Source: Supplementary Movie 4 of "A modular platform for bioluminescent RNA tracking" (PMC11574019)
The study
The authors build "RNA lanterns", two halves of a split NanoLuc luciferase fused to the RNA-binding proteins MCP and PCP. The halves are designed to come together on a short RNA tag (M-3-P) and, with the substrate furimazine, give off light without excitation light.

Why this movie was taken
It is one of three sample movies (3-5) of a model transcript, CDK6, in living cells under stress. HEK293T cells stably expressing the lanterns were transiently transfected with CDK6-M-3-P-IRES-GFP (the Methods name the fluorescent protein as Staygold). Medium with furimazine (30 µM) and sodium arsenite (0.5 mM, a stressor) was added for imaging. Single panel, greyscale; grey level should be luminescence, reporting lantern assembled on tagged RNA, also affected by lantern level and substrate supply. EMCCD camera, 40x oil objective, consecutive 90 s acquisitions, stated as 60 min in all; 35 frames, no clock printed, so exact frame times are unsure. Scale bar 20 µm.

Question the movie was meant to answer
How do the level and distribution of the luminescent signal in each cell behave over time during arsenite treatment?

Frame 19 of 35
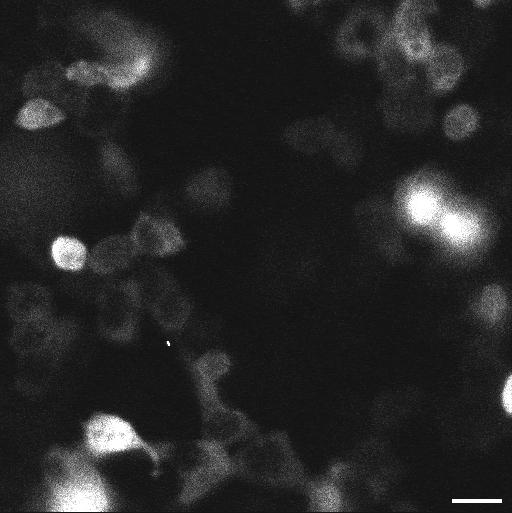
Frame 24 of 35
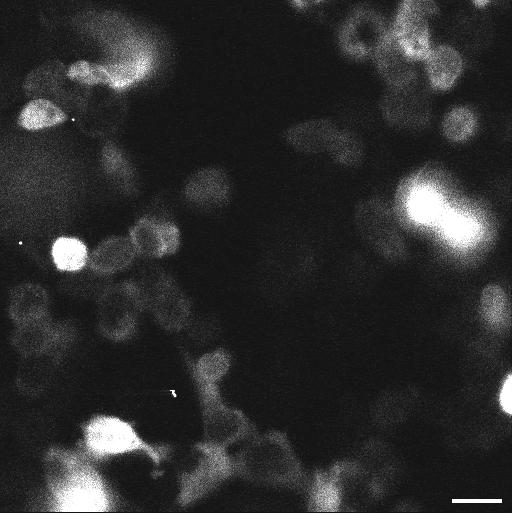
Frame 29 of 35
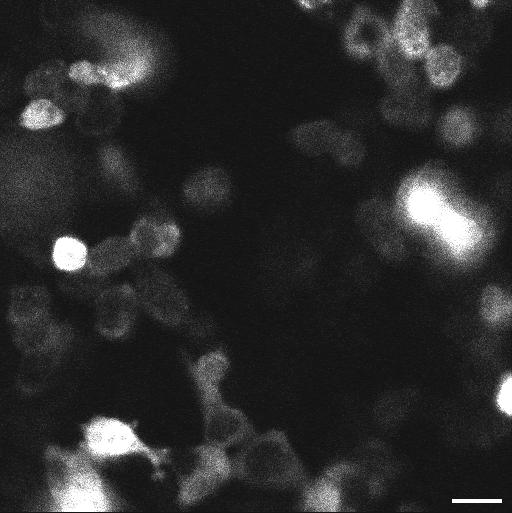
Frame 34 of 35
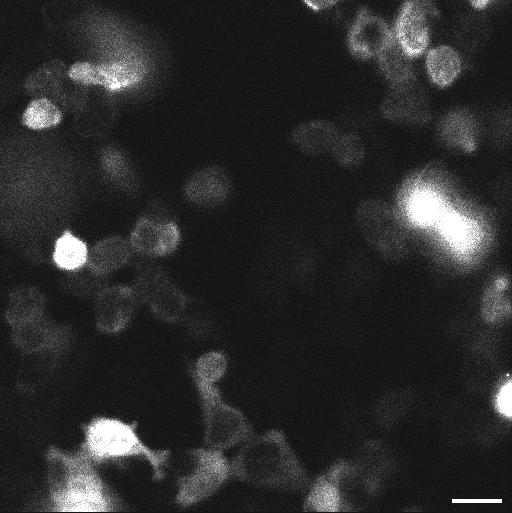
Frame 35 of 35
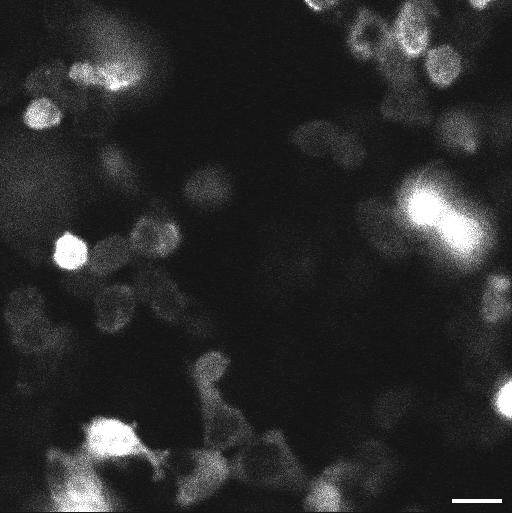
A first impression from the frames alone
One compact speck appears and strengthens while the rest of the signal stays diffuse. Seen, as measured in the notes: a spot about 2 µm across stands out from about frame 23, stays in nearly one place and goes from about 1.7 to 2.7 times its surroundings by frame 35. Field light is flat or falling for much of this, so substrate supply alone does not explain the rising local contrast. Inference: a growing cluster of tagged CDK6 RNA or a stress granule. A fold of membrane, a vesicle or a structure coming into focus remain possible, and it is a single example.

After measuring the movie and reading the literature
One glowing speck slowly brightens in a cell
During about an hour of arsenite stress, one speck of RNA-reporter light about 1.5 µm across brightened in one dim human cell while the rest of that cell levelled off; it is a single event, and the movie cannot say whether it is a stress granule, a spot in the nucleus, a clump of reporter or a change in cell shape or focus.

No test available here can identify the speck: there is no z-stack, G3BP1 channel, RNA probe, nuclear marker or untreated control for this movie. What follows is one event: 1 of 7 compact specks tracked (3 here, 4 in Movie 2) gained contrast through to the end.

The speck itself is real. It lies in a dim cell above the bright teardrop-shaped cell at upper left. At a fixed place it is near its surroundings until about frame 16, clear at frame 19 and 2.2 times its surroundings at frame 35; the fitted peak gives 1.9 at frames 23-24 and 2.8 at 33-35, matching the first reader. It persists for 17 frames, is about 1.5 µm wide, is unsaturated and is not fixed to the camera. The rise is uneven: the fitted peak dipped after frame 22, and contrast stepped up at frame 27.

The growth is local. Between frames 26-29 and 32-35 the speck's light rises by a third while its cell falls by about 2%; it ends at 2.6% of the cell's light. Substrate supply alone cannot do that. Focus or cell shape is less easily dismissed. The host's edges stay equally sharp and the speck does not clearly narrow, but texture rises late in the host and in two other cells, and another cell visibly loses sharpness.

A stress granule or similar RNA cluster is the leading single reading, at about 30%. Dose and timing fit, and a poorly recruited RNA would stay mostly diffuse. Against it, arsenite usually gives many granules in most cells. The speck is at or over a dim zone that may be the nucleus, so a transcription site is possible; a related split probe showed such sites. Aggregates, folds and vesicles remain open.

Compact light is not specific to a forming granule. A second speck in this movie rose and then fell, a third stayed flat, and Movie 2 holds specks present from about frames 8-12 without gain in contrast, one beside a cell.

The paper already says that punctate-like structures occur in some cells and that granule identity could not be confirmed. All four figures of the stress experiments were viewed; the CDK6 figure plots whole-cell intensity only, and a reviewer saw no evident granules in the movies. What is left as new is the time course of one unidentified speck.

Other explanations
1) Structure entering focus or cell changing shape, about 20-25%. For: the step at frame 27; host texture without the speck rises 0.078 to 0.092-0.099, and two other cells without such a speck also gain late texture (0.090 to 0.135; 0.062 to 0.083); a cell at upper right loses edge sharpness (0.149 to 0.079) and the cluster near it gains (0.097 to 0.114), so cell-level changes in height or focus do occur. Against: host edge sharpness steady at 0.11-0.13; texture at the speck rises more than in the host (0.115 to 0.188); no clear narrowing; flux rises.

2) Membrane fold, bleb, vesicle or lantern aggregate, about 25%. For: cells retract, round and bleb late; Movie 2 specks are present from about frames 8-12, one beside a cell. Against: nothing specific.

3) Nuclear focus (transcription site or retained RNA), about 15%. For: in averaged frames 8-20 the speck is at the edge of, or over, a dim central zone that may be the nucleus; MCP carries an NLS; split sfGFP on this kind of tag showed 1-2 nuclear loci (PMC6913125). Against: outline ambiguous and open toward the thin cell edge; widefield, no nuclear marker; no NLS is described for PCP.

4) Substrate supply alone: does not explain contrast rising within a flat cell.

5) Noise, cosmic ray, hot pixel: excluded by 17 consecutive frames and by movement, under 3%.

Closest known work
PMC11574019 (source; opened): nearest. Same system; reports punctate-like structures in some cells, granule identity unconfirmed. Left as new: only the time course of one unidentified speck.
PMC11347133 (opened): mRNAs in stress granules in COS7, 0.5 mM arsenite, 10 vs 45 min; granules identified and imaged by super-resolution fluorescence.
PMC7812873 (opened): smFISH; about 15% of luciferase reporter mRNA in granules after an hour of arsenite; fixed cells, other RNA.
PMC6913125 (opened): split sfGFP on MS2/PP7 sites shows 1-2 nuclear loci, presumed transcription sites; no arsenite in the passages found.
PMC10651888 (abstract only): RNAs in arsenite granules in HEK293T; CDK6 not checked.

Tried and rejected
First looked beside the bright bottom-left teardrop: no matching speck; the right cell is at upper left. Noise, cosmic ray and hot pixel rejected. A field-wide focus shift is not supported, but cell-level changes are seen and keep focus or shape open. Among 240 local maxima in dim pixels of frames 33-35 the speck ranks first (1.48; 99th percentile 1.33), with a cell-edge patch close behind at 1.42; that list is not a count of specks. Phase correlation on the host gave zero vertical shift in every window and was not relied on. Movie 2 ratios above about 10 are unstable because the surroundings are near background. Backward tracking before frame 17 follows the local maximum and is biased upward, so earlier onset is only possible. Literature searches found no closer bioluminescent RNA granule case.

